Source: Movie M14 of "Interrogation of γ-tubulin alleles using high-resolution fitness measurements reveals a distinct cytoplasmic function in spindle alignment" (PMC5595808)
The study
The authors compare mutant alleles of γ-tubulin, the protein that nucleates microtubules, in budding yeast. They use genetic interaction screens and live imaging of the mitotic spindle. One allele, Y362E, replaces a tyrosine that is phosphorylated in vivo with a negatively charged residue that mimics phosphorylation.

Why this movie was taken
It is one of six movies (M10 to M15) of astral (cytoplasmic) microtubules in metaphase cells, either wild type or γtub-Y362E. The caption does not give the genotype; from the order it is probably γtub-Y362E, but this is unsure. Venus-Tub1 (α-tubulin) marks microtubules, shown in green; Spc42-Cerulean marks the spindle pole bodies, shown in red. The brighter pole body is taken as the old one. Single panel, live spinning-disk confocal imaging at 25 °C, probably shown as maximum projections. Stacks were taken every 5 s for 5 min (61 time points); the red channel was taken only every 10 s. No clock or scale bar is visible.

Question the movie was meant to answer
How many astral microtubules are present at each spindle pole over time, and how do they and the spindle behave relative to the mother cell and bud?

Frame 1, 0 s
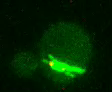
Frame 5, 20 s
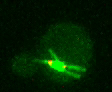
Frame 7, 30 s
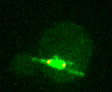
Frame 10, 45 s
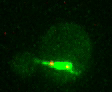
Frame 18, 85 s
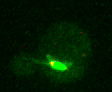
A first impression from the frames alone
The metaphase spindle seems to 'breathe': pole separation rises as it moves toward the neck and falls as it retreats. Seen: the notes call spindle length roughly constant, but by eye the distance between the Spc42 foci rises and falls with position. It falls during the retreat from 40 to 60 s, rises on the advance to 75-85 s, is shorter at 150-165 s when the spindle is deep, and rises on the advance to 180-195 s. It is short again at 210 s and longest near closest approach at 255-265 s, then falls on the last retreat. Swings are roughly 10-25% of the mean. Both foci are in one channel, so the offset between tubulin and Spc42 timing cannot cause this. Inference: force on the old pole may stretch the spindle as well as move it, so astral force would reach the kinetochore and interpolar microtubules. Tilt in depth could give the same projected change. Tubulin length supports the swings in the first and last cycles but is less clear at 150-165 s.

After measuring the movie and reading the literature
Spindle length wobbles, loosely tracking position once
In one yeast cell the flat-image distance between the two spindle poles rises and falls by a few tenths of a micrometre and, only in the second half of the movie, tends to be longer when the spindle is nearer the bud; none of five sibling cells shows a significant link of this kind, and spindle tilt out of the image plane was not measurable and could produce it.

A metaphase spindle in budding yeast is pulled toward the bud neck by astral microtubules, while internal motors and kinetochore microtubules set its length. The first reader proposed that the two are coupled, so that pulling stretches the spindle. The decisive test, true 3D length, cannot be run on this projected movie. The replication test could be run and went against the claim: 0 of 5 sibling cells.

The swings are real in this cell, which matches the paper's Fig 5a Y362E cell 2. Fresh Spc42 exposures give 13.1, 16.2, 13.5, about 15, 13.2, 15.6, 13.3, 17.8 and 14.8 px in turn, mean 15.0, SD 1.02 px, against a simulated error of about 0.15 px. In estimated units this is 1.08 +/- 0.07 um.

The link with position is partial. After drift correction, length goes with old-pole distance at r=-0.60 and with midpoint distance at -0.48, p 0.01-0.03. It is absent at 0-150 s (midpoint +0.03), strong at 160-300 s (-0.70), and vanishes without drift correction. Length rises during the 30-40 s retreat and falls at 140-160 s with the spindle nearly still. The two best-resolved siblings, both wild type by order, have the opposite midpoint sign; the others lean the claimed way but not significantly, with many unresolved frames.

The cause is untested. Tubulin length follows the poles after 160 s (r about 0.67 at three of four thresholds), so the projected spindle really changes, but tilt shortens both. Tilts of 0-43 degrees would suffice. Ordinary fluctuation would also suffice: the SD is at or below what Fig 1d shows for both strains. Evidence on pulling is mixed: a microtubule into the bud accompanies lengthening at 160-180 s, but it is also there during the shortening at 150-160 s, and no long one is visible as the spindle reaches its maximum at 220-260 s. Length does not follow approach speed.

The paper reports length fluctuation (Fig 1d), instantaneous length (Fig 4e,f), mean neck distance against mean length (Fig S3) and astral counts (Fig S4), but no within-cell length-position trace. The She1 study (PMC5584168) already describes astral pulling as a load that can stretch apart weakened spindles. What remains is one unreplicated correlation in one cell. Commitment: ordinary fluctuation and tilt about 85%, astral stretching about 10%. The authors' 3D tracks in wild type, Y362E, dyn1-delta and kar9-delta could settle it.

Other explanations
1) Astral pulling on the old pole stretches the spindle: about 12%. For: late correlation; at 160-180 s a clear astral microtubule runs into the bud while length goes 13.2 to 15.5 px and the spindle advances. Against: the same microtubule is already present at 150-160 s when the spindle is shortening to 13.2 px; no long bud microtubule is visible at 220-260 s, when the spindle lengthens to its maximum, only a short stub at 265-270 s (dim and bleached, so weak); length is unrelated to the approach in the preceding 10 s (r=-0.02) and to central velocity (-0.32, shift p 0.29), and long spindles tend to be followed by retreat (forward -0.45); 0/5 siblings.
2) Tilt at constant length: about 40%; z needed.
3) Intrinsic length fluctuation unrelated to position: about 45%; size fits Fig 1d.
4) Localisation error, stale red frames, red/green offset: rejected for the swings.
5) Motion during one z stack: estimate only; about 1.5 s per stack, so pole skew is below about 0.6 px at the fastest movement (up to 0.4 px/s), less for poles a few planes apart. Cannot give the 2-4 px swings.
6) Shared-coordinate arithmetic: about -0.15 of the old-pole r on average.
7) Drift-correction error: the correlation needs the correction; the neck lines up after it, but this is a real dependence.

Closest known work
PMC5584168 (She1; passages opened) is nearest for mechanism: dynein pulls the metaphase spindle via astral microtubules, crosslinkers resist deformation, and she1-delta spindles break and are stretched apart, largely dynein-dependent. Same: astral force as a load on the spindle. Differs: mutant breakage, not reversible length change in an intact spindle. PMC5595808 (source, opened): nearest for the quantity, 3D length fluctuation in many cells; no time relation to position. PMC3983083 (passages opened): measured spindle length and pole-neck distance in projections; no length-position coupling in the passages read. PMC6080947 (opened, searched for spindle length/stretch/deform, no match). Nazarova 2013 not found by search, not read. Left as new: only an unreplicated within-cell correlation in one cell.

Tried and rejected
Whole-movie green bar length (r=-0.09); in-plane angle (r=0.17, does not explain length); velocity (backward -0.02, central -0.32, forward -0.45: no sign that pull precedes lengthening); pole intensity ratio as a focus proxy (-0.29, uninformative); no drift correction (-0.15/-0.18); five siblings with and without a resolution filter. The first-draft worry that close sibling spots were fit failures was tested: most are real two-spot fits in M13 and M15, less secure in M12. Searches 24-26, 29-31, 33 returned no paper reporting the coupling in titles, abstracts or openings.

